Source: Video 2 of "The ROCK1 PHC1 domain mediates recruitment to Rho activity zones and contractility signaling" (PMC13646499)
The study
The authors use live imaging of adherent human U2OS cells to ask how the kinase ROCK1 is coupled to activity of the small GTPase Rho at the cell cortex, and which parts of ROCK1 matter.

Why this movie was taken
It compares full-length ROCK1 with two N-terminally truncated versions. Each cell co-expresses mCitrine-GEF-H1 C53R (left image of each pair), a constitutively active Rho activator used to stimulate the contraction signalling network and as a readout of Rho activity, and an mCherry-tagged ROCK1 construct (right image). A: full-length ROCK1. B: RBD-PHC1 (residues 947–1354; canonical Rho-binding domain plus C-terminal PHC1 domain). C: dPHC1 (residues 1016–1354; PHC1 plus a short dimerizing coiled coil, without previously reported Rho-binding sites). Images are greyscale TIRF, which selectively detects fluorescence at or near the plasma membrane attached to the collagen-coated glass. 7.5 frames per min (8 s apart); printed clock 00:00 to 29:52 min:sec. Scale bars 10 µm.

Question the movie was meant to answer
How does the signal of each ROCK1 construct near the plasma membrane behave over space and time relative to GEF-H1, and does this differ between constructs?

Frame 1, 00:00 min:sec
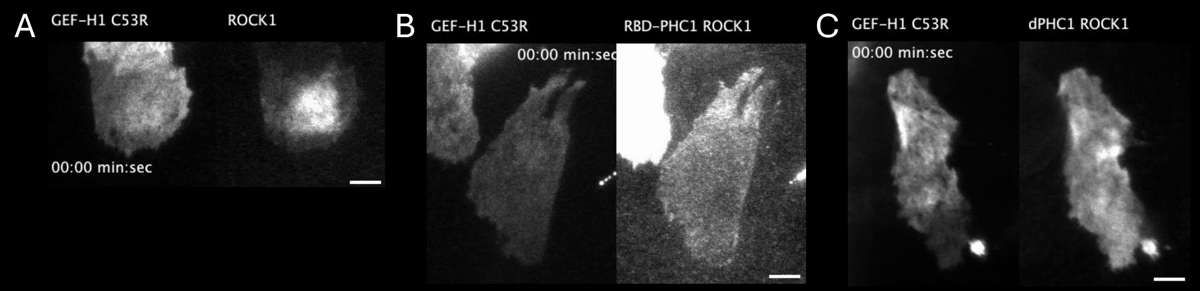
Under the adherent membrane of these U2OS cells, a contraction circuit is running. GEF-H1 loads Rho with GTP, active Rho recruits effectors, and ROCK promotes myosin II activity by phosphorylating its light chain and inhibiting myosin phosphatase. The C53R mutation frees GEF-H1 from microtubules and so keeps it active. In earlier work, active Rho also bound GEF-H1 and drew more of it to the membrane, while slower, myosin-dependent inhibition produced pulses and waves (PMC7710677). GEF-H1 at the membrane can therefore report Rho activity. The truncations, which lack the kinase domain, ask whether the C-terminus suffices to follow that activity, with or without the canonical Rho-binding domain.

At the start, the three constructs are distributed differently. Full-length ROCK1 is concentrated beneath the cell centre and fades toward the margins; GEF-H1 stays clear at the margins but is also somewhat raised under the centre. This could be a shared pulse already under way or more cytosol in a thicker region. RBD-PHC1 is weak and grainy in the main cell, somewhat enriched toward its finger-like end, while GEF-H1 is dim and fairly even. The dPHC1 cell already has patchy GEF-H1, strongest along one flank, and dPHC1 is also uneven, overlapping it only partly. One frame cannot separate dynamic Rho-dependent recruitment from cell thickness, adhesion or expression differences.

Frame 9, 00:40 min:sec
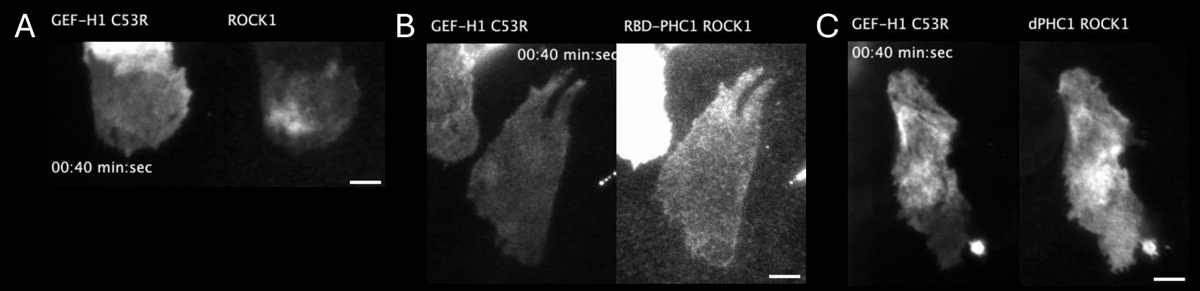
Full-length ROCK1 and GEF-H1 are moving together, so the opening patch is a Rho-linked wave near its end. The broad central ROCK1 patch breaks up from about 16 s, its centre of mass shifts toward one flank by roughly 9 µm, and by 40 s the cell centre has largely cleared. A smaller patch also strengthens near the cell's opposite shoulder. GEF-H1 starts with its own central patch, which also slides toward that flank by 16–24 s and has lost most of its excess by 40 s, while ROCK1 is still bright at the flank. Gain on one side with loss behind it, within a hardly moving outline, argues against cell thickness and fits recruitment by active Rho followed by delayed inhibition, probably through myosin.

In the dPHC1 cell, GEF-H1 builds up in the mid-body and dPHC1 brightens in roughly the same region, a first hint that it can follow Rho activity without the canonical Rho-binding domain. The tail still carries dPHC1 with little GEF-H1. RBD-PHC1 and its dim GEF-H1 show no clear pulse yet.

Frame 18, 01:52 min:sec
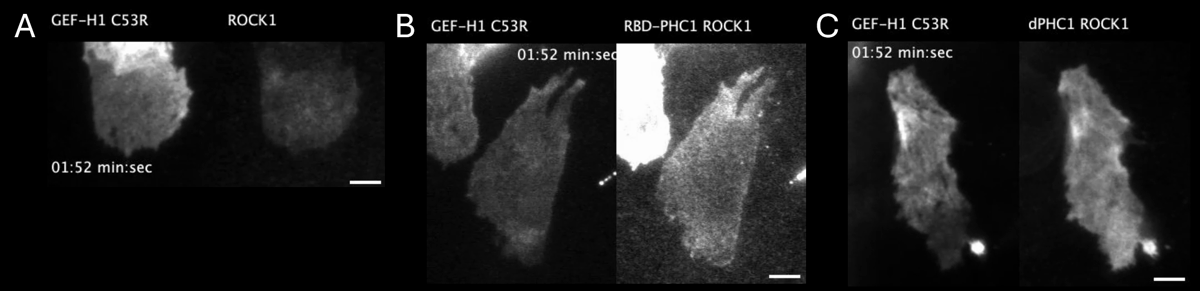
The circuit is now switching off after a burst of activity. In the full-length cell, ROCK1's flank patch is gone by 00:56, within about 16 s, and the membrane stays dim to 01:52, as expected if release outpaces recruitment during a recovery phase. GEF-H1 drops at the same flank by about a fifth between 00:48 and 00:56 and then stays even, so the two proteins leave together.

The dPHC1 cell shows coupling too. The mid-body dPHC1 patch shrinks from its tail-facing side, lingers beside the concave flank, and is largely lost by 01:44 as mid-body GEF-H1 also falls. dPHC1 then rises on the opposite flank, where GEF-H1 is already strong. This favours recruitment following Rho activity over fixed thickness, although direct Rho binding is not shown.

In the RBD-PHC1 cell, GEF-H1 now pulses: one flank spot peaks near 00:56–01:04 and fades, while a second lower on the flank peaks near 01:12 and moves into the broad end, where it is still strong at 01:52. RBD-PHC1 rises by about a third at the second site by 01:28 and then at the broad end, trailing GEF-H1. The first spot has little counterpart, so recruitment is visible but weak against a grainy background.

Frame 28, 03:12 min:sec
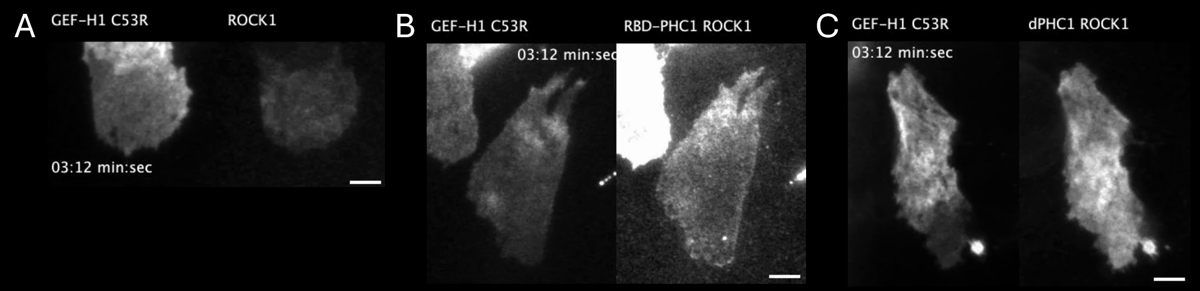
The contraction circuit is firing again in the dPHC1 cell, in a mid-body region it had recently left. dPHC1 returns first along the two flanks around 02:08–02:16, joins across the body by 02:32, and extends toward the tail by 03:12. GEF-H1 strengthens in broadly the same region, while the older dPHC1 patch on the upper flank fades. A second mid-body burst about two and a half minutes after the first suggests an excitable cycle: Rho amplification restarts once inhibition, probably myosin-dependent, has relaxed. The truncation still follows it without the canonical Rho-binding domain.

In the RBD-PHC1 cell, the GEF-H1 patch at the broad end fades by about 02:30, and RBD-PHC1 declines there after it. A flank spot refires by 02:48 and a stronger GEF-H1 burst builds at the base of the finger-like protrusions. RBD-PHC1 follows both by 03:12, rising by roughly 40% at the flank spot but only about 20% at the finger base, where it was already enriched.

Full-length ROCK1 stays dim with no sustained new patch, and GEF-H1 stays fairly even, so this cell remains between pulses.

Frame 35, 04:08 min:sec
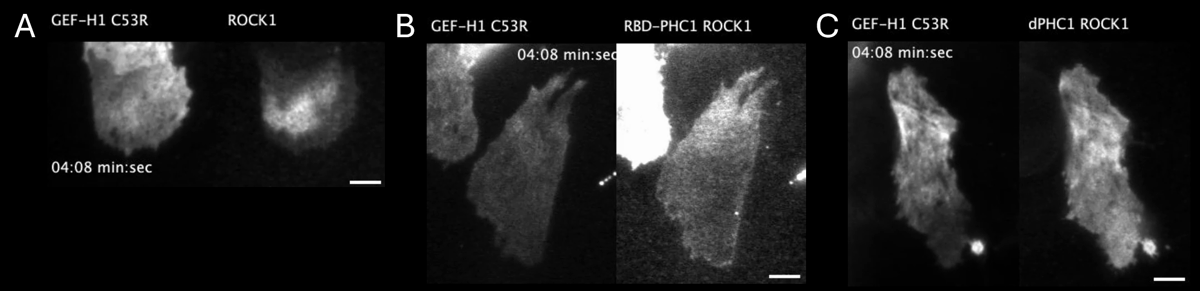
Full-length ROCK1 has fired again after roughly three minutes of quiet. Its membrane signal is still low at 03:36, but by 03:52 ROCK1 has gathered at one flank and the cell centre, with a weaker patch toward the opposite shoulder. These join and brighten into an oblique band by 04:08, while the outer margin stays dim. Near-simultaneous ignition at several sites that then merge fits local Rho amplification better than one front sweeping across. The steady outline argues against cell thickness. GEF-H1 nearly doubles in the same central band between 03:36 and 04:08, rising with ROCK1, so this pulse again carries its Rho-linked partner.

The truncation cells are coming down. In the RBD-PHC1 cell, the GEF-H1 bursts fade by about 03:52. RBD-PHC1 falls back at the flank spot and loses its sharp patch at the finger base, but keeps a diffuse enrichment there, so only part of the finger-end signal probably follows Rho. In the dPHC1 cell, mid-body GEF-H1 and dPHC1 decline broadly together, leaving both stronger in the upper body, probably as inhibition catches up.

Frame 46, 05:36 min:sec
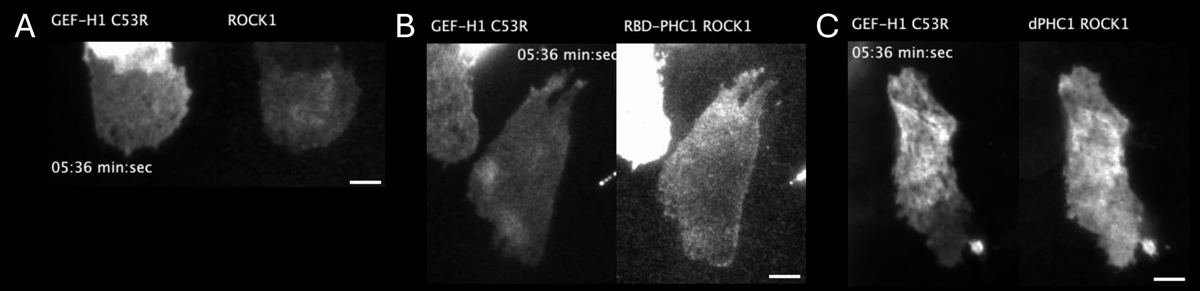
Full-length ROCK1 completes a full pulse in step with GEF-H1. From 04:08 to 04:24 the ROCK1 band fills out along the opposite shoulder and toward the margin, then stays high until about 05:04. Loss then spreads through the whole band within about 20 s, slightly sooner at the flank where it had begun, and ROCK1 is nearly gone by 05:36. GEF-H1 in the central region reaches about two and a half times its resting level during the plateau and falls about 10 s before ROCK1. A pulse that ends almost everywhere at once, rather than being chased across the cell, fits inhibition maturing together in cortex that had ignited together; myosin is not imaged.

In the RBD-PHC1 cell, GEF-H1 refires at the finger base, concentrates at one shoulder by 04:40, then fades as the flank spot reignites from 04:56 and a site nearer the broad end follows. RBD-PHC1 now rises by about a quarter on the flank and lower flank by 05:36, more diffusely than the GEF-H1 spots but in the same places.

In the dPHC1 cell, mid-body GEF-H1 dips, then rebuilds by 05:36 with broader dPHC1 brightening, a third burst roughly 2.5 minutes after the second.

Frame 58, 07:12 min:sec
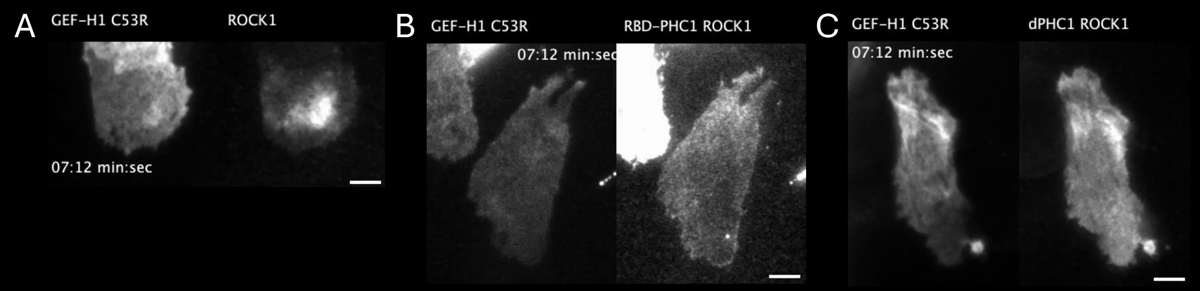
The dPHC1 cell completes its third burst, and its termination strengthens the coupling. dPHC1 fills the mid-body until about 06:08–06:24, then clears mostly between 06:40 and 06:56, leaving it on the two upper flanks, where it sharpens by 07:12. Mid-body GEF-H1 falls roughly 10 s earlier, as expected for something recruited downstream of Rho. The fixed outline argues against thickness; delayed inhibition, probably through myosin, could end the burst.

Full-length ROCK1 stays low until about 06:24, ignites at one focus between centre and flank by 06:40, and spreads into a bright band by 07:12, nearly three minutes after the last onset. GEF-H1 brightens at the same focus, but by only about half over its resting level, less than in the previous pulse, so the two amplitudes do not scale simply.

In the RBD-PHC1 cell, GEF-H1 activity runs along the flank into the broad end near 06:00 and fades as a finger-base spot flares near 06:24. RBD-PHC1 follows the flank wave: it rises by a third to a half along the same path by 06:16–06:24, some 16 s after GEF-H1, and mostly subsides by 07:12. Its persistent speck lacks matching GEF-H1 and is probably an aggregate or vesicle.

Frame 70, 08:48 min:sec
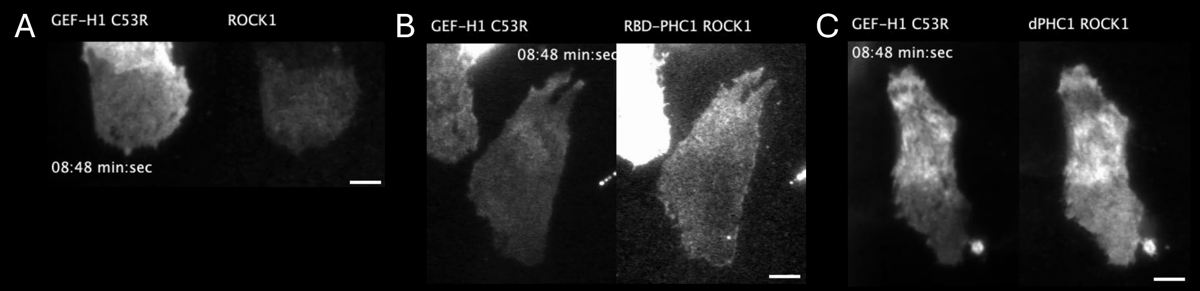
Full-length ROCK1 now shows a clear travelling wave. From its focus near one flank, ROCK1 spreads across the centre toward the opposite flank by 07:44. By 08:00 the starting region hollows out while ROCK1 persists around it. Only a patch at the far flank remains at 08:16, and it is nearly gone by 08:48. Release thus follows the order of recruitment, with both edges crossing at roughly 25–40 µm per minute, as expected if delayed inhibition, probably through myosin, chases Rho activity. GEF-H1's smaller rise also ends at the far flank, near 08:00, slightly before ROCK1 leaves it.

In the dPHC1 cell, the upper-flank signals fade and a fourth mid-body burst builds. Both proteins reach half their rise near 08:26, and by 08:48 they form a matching broad band, so dPHC1 is recruited almost as soon as Rho-linked GEF-H1.

In the RBD-PHC1 cell, GEF-H1 flares along the lower flank near 08:08 and arcs beneath the finger base, then weakens. RBD-PHC1 rises by almost half on the lower flank by 08:16 and fades after GEF-H1, while near the fingers it becomes only diffusely stronger.

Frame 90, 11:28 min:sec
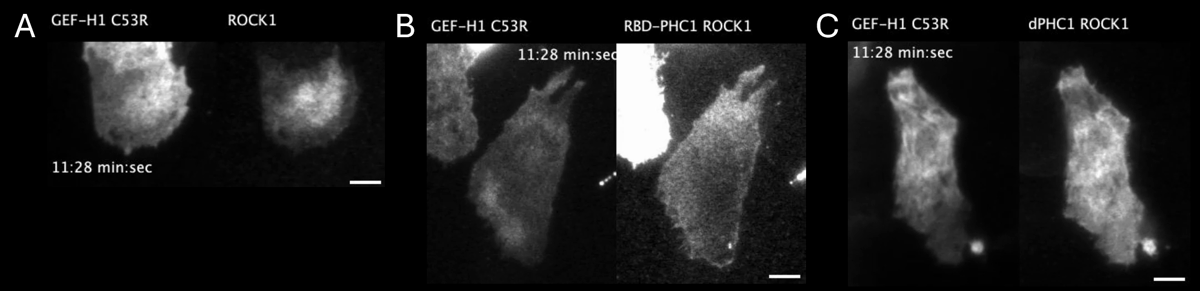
Full-length ROCK1 shows what looks like a firing threshold. Through the quiet phase ROCK1 makes a small off-centre focus at 09:44 that is gone by 10:08, and another near the margin at 10:32, but neither spreads. Between 10:32 and 11:04 it then ignites across the centre and adjoining shoulder, and by 11:28 it fills a broad patch. Weak foci that die while later ones spread fit an excitable system, in which Rho amplification probably must outrun residual inhibition. GEF-H1 about doubles in the same region, rising slightly ahead of ROCK1 at the shoulder, about four minutes after the last onset.

In the dPHC1 cell, the mid-body burst peaks near 09:00 in both proteins and disperses by about 10:08, when dPHC1 is stronger in the upper body. A fifth mid-body burst follows: both proteins climb through 10:50 and are high by 11:28, so the cycle keeps its two-to-three-minute pace.

In the RBD-PHC1 cell, GEF-H1 concentrates at the finger-base shoulder by 10:32 and then fades, while flank activity strengthens by 11:04 and advances toward the broad end. RBD-PHC1 rises along the flank behind it, by about 40% or more by 11:28, but responds only slightly at the finger base. The same construct therefore follows GEF-H1 better in one region than another.

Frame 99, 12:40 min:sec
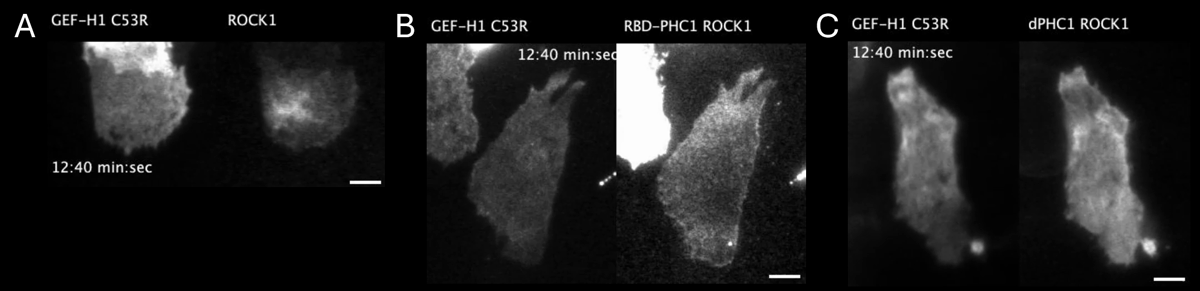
Full-length ROCK1 completes the pulse as another wave, with recruitment and release running in the same order. ROCK1 extends from the centre and shoulder to the opposite flank by 11:52, forming a bright band by about 12:08. It clears first from the shoulder where it had started, from 12:16, and by 12:40 remains only as a weaker patch between the centre and the far flank. GEF-H1 falls about 10 s ahead of ROCK1 along the same path. This short lag fits ROCK1 acting downstream of Rho, perhaps held briefly as Rho activity falls.

In the RBD-PHC1 cell, the GEF-H1 wave moves from the flank into the broad end, narrows to a spot there by 12:08–12:16 and is gone by 12:40. RBD-PHC1 makes the same journey later: it is high on the lower flank by 12:00, rises by about half at the broad end and peaks there near 12:24, up to half a minute after GEF-H1. A signal that follows the wave's path is hard to explain by noise or fixed thickness, so this construct too is probably recruited with Rho activity.

In the dPHC1 cell, both proteins lose their mid-body burst by the same fraction, nearly 40%, leaving broad distributions until the next cycle.

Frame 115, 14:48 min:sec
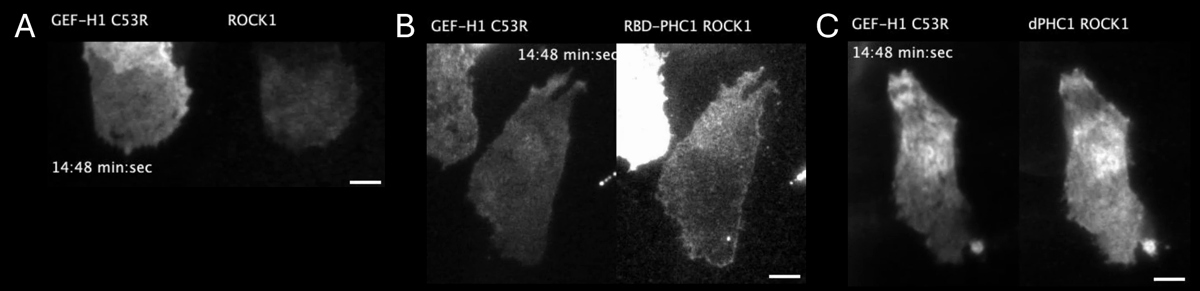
The dPHC1 cell's circuit has restarted after its lull, so the earlier flattening was a pause rather than the end of cycling. dPHC1 first dims on the upper flanks, then gathers in a soft patch farther down one flank by 13:44. It spreads into the body by 14:08, joins across the upper mid-body by 14:24 and concentrates toward the opposite flank by 14:48, while the initiating patch fades. GEF-H1 strengthens in the same upper mid-body from about 14:08, supporting recruitment with Rho activity. The match is incomplete: near the narrow upper end, GEF-H1 is bright where dPHC1 stays low, so something besides Rho probably limits binding there.

In the RBD-PHC1 cell, GEF-H1 ignites at the finger-base shoulder by 14:08, forms an arc across the body by 14:24 and largely fades by 14:48. RBD-PHC1 may strengthen slightly there, but shows no distinct arc.

Full-length ROCK1 loses its last patch by 13:04 and stays low, with GEF-H1 even, as expected between pulses.

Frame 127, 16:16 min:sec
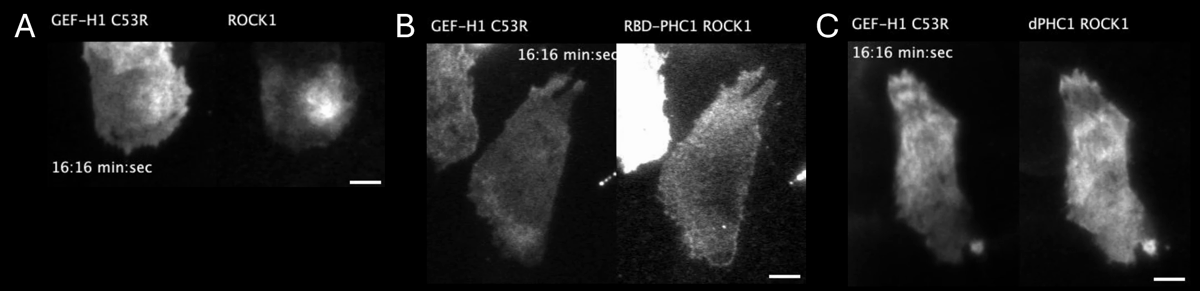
Full-length ROCK1 ignites again, nearly five minutes after its last onset. ROCK1 stays low until about 15:28, gathers at one focus between the centre and one flank by 15:44, then brightens steeply and roughly doubles in width by 16:16. GEF-H1 develops a patch in the same place by 16:00 and about doubles there, so this pulse again matches local Rho activity. The long quiet followed by rapid growth fits positive feedback escaping residual inhibition, and the steady outline argues against thickness.

In the RBD-PHC1 cell, GEF-H1 fires on the flank from 14:56, roughly doubles there by about 15:28, then travels along the margin, leaving mainly a broad-end patch by 16:16. RBD-PHC1 tracks this wave: it rises by about 40% or more on the flank by 15:28–15:52, then on the lower flank, and is up by half at the broad end at 16:16, each time after GEF-H1. Its broader, later patch suggests slower unbinding or a wider local pool.

In the dPHC1 cell, the upper mid-body burst fades, with GEF-H1 and dPHC1 each losing nearly 40% of their mid-body signal.

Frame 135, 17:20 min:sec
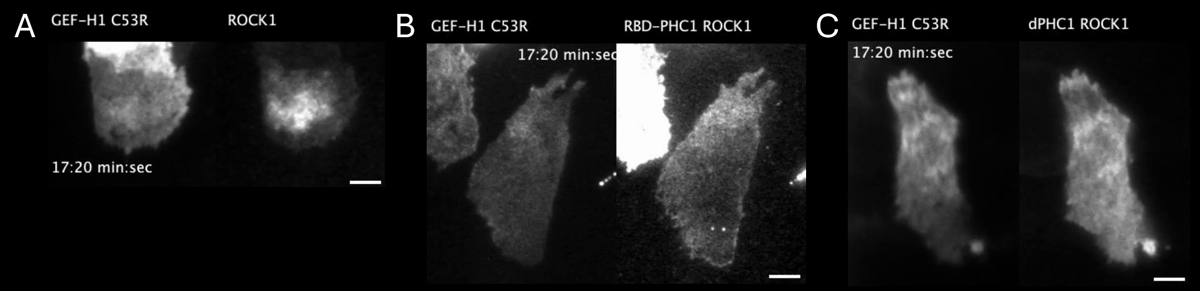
Full-length ROCK1 turns its single focus into another travelling wave. Recruitment spreads from the starting flank across the centre by 16:40–16:56 and reaches the opposite flank by about 17:12, while ROCK1 clears behind it from around 16:56. Both edges cross at roughly 25 µm per minute and the patch as a whole shifts about 8 µm in the last minute, within an almost unchanged outline. This fits Rho amplification igniting neighbouring cortex while delayed inhibition, probably through myosin, shuts off the rear. GEF-H1's patch makes the same crossing, then dims by 17:20 while ROCK1 remains strong, repeating the lag of about 10 s expected of a downstream effector.

In the RBD-PHC1 cell, GEF-H1's broad-end patch is gone by about 16:40, and activity rises weakly near the finger base. RBD-PHC1 is still high at the broad end at 16:40 and then drains from the flank and broad end by 17:20, outlasting GEF-H1, while its finger-end enrichment changes little; two compact specks lack GEF-H1 partners and are probably aggregates or vesicles.

The dPHC1 cell fires a smaller mid-body burst, peaking near 16:56 in both proteins at about 30% above the preceding trough and half gone by about 17:20–17:30, so the cycle continues at lower amplitude.

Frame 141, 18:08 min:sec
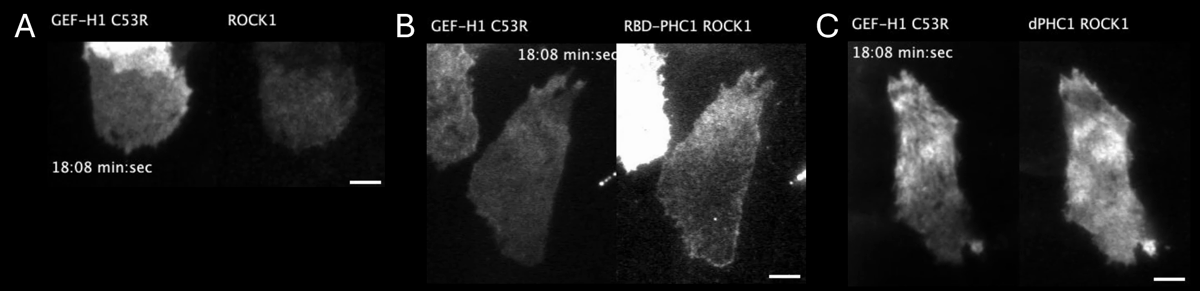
Full-length ROCK1 finishes its wave as release overtakes recruitment. The band clears from its trailing side, shrinks to a patch near the far flank by 17:36, then to a small remnant by 17:52, and is essentially gone by 18:08. At the centre GEF-H1 is almost back to rest by 17:36, about 10 s ahead of ROCK1, but at the far flank a faint GEF-H1 patch remains and the two proteins decline together. The unchanged outline again argues against thickness; delayed inhibition, probably through myosin, may extinguish the front as it runs out of fresh cortex.

In the dPHC1 cell, a new burst begins. GEF-H1 strengthens through the upper and mid-body from about 17:52, and dPHC1 gathers into brighter patches there by 18:00–18:08; some of the crisper texture comes from restored focus, but the tail brightens much less. Near the narrow upper end dPHC1 again stays low where GEF-H1 is bright, supporting a second limit on binding.

In the RBD-PHC1 cell, GEF-H1 flares at the finger-base shoulder at 17:28, loosens into a faint arc and fades. RBD-PHC1 continues to fall along the flank and broad end after the last wave, and keeps its diffuse finger-end enrichment without a distinct matching spot.

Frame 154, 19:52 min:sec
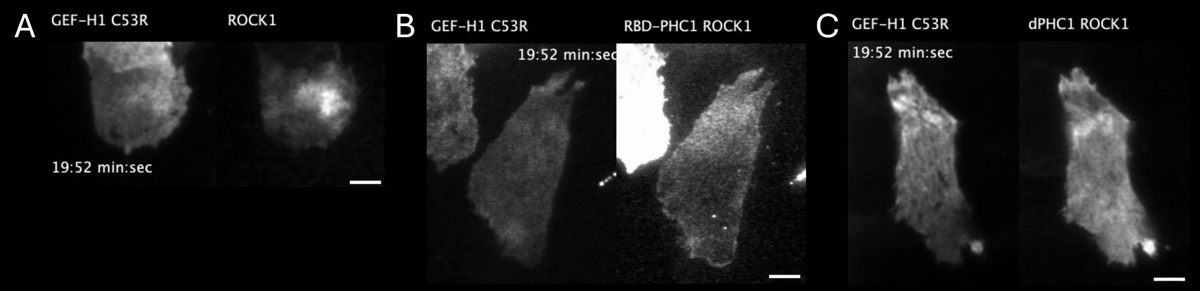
The dPHC1 cell completes the new burst. dPHC1 condenses into a sharp upper mid-body patch by 18:24–18:40, still holds it at 18:56, then loses it and its flank arm by 19:20, leaving an arc just below the narrow upper end. Mid-body GEF-H1 is already weakening by 18:40, so dPHC1 again seems to outlast Rho activity, as a downstream binder would. The outline is almost fixed, which argues against thickness; probable myosin-dependent inhibition could end the burst.

Full-length ROCK1 reignites only about a minute after its last wave died and some three minutes after its previous onset, so recovery time varies. A faint focus between centre and flank at 18:56 grows steeply by 19:20 and broadens across the centre by 19:52. GEF-H1 shows a weaker patch there from about 19:20.

In the RBD-PHC1 cell, GEF-H1 gathers beneath the finger base from 18:56, peaks at the shoulder near 19:20 and fades. RBD-PHC1 strengthens slightly and diffusely there, possibly late, weak recruitment.

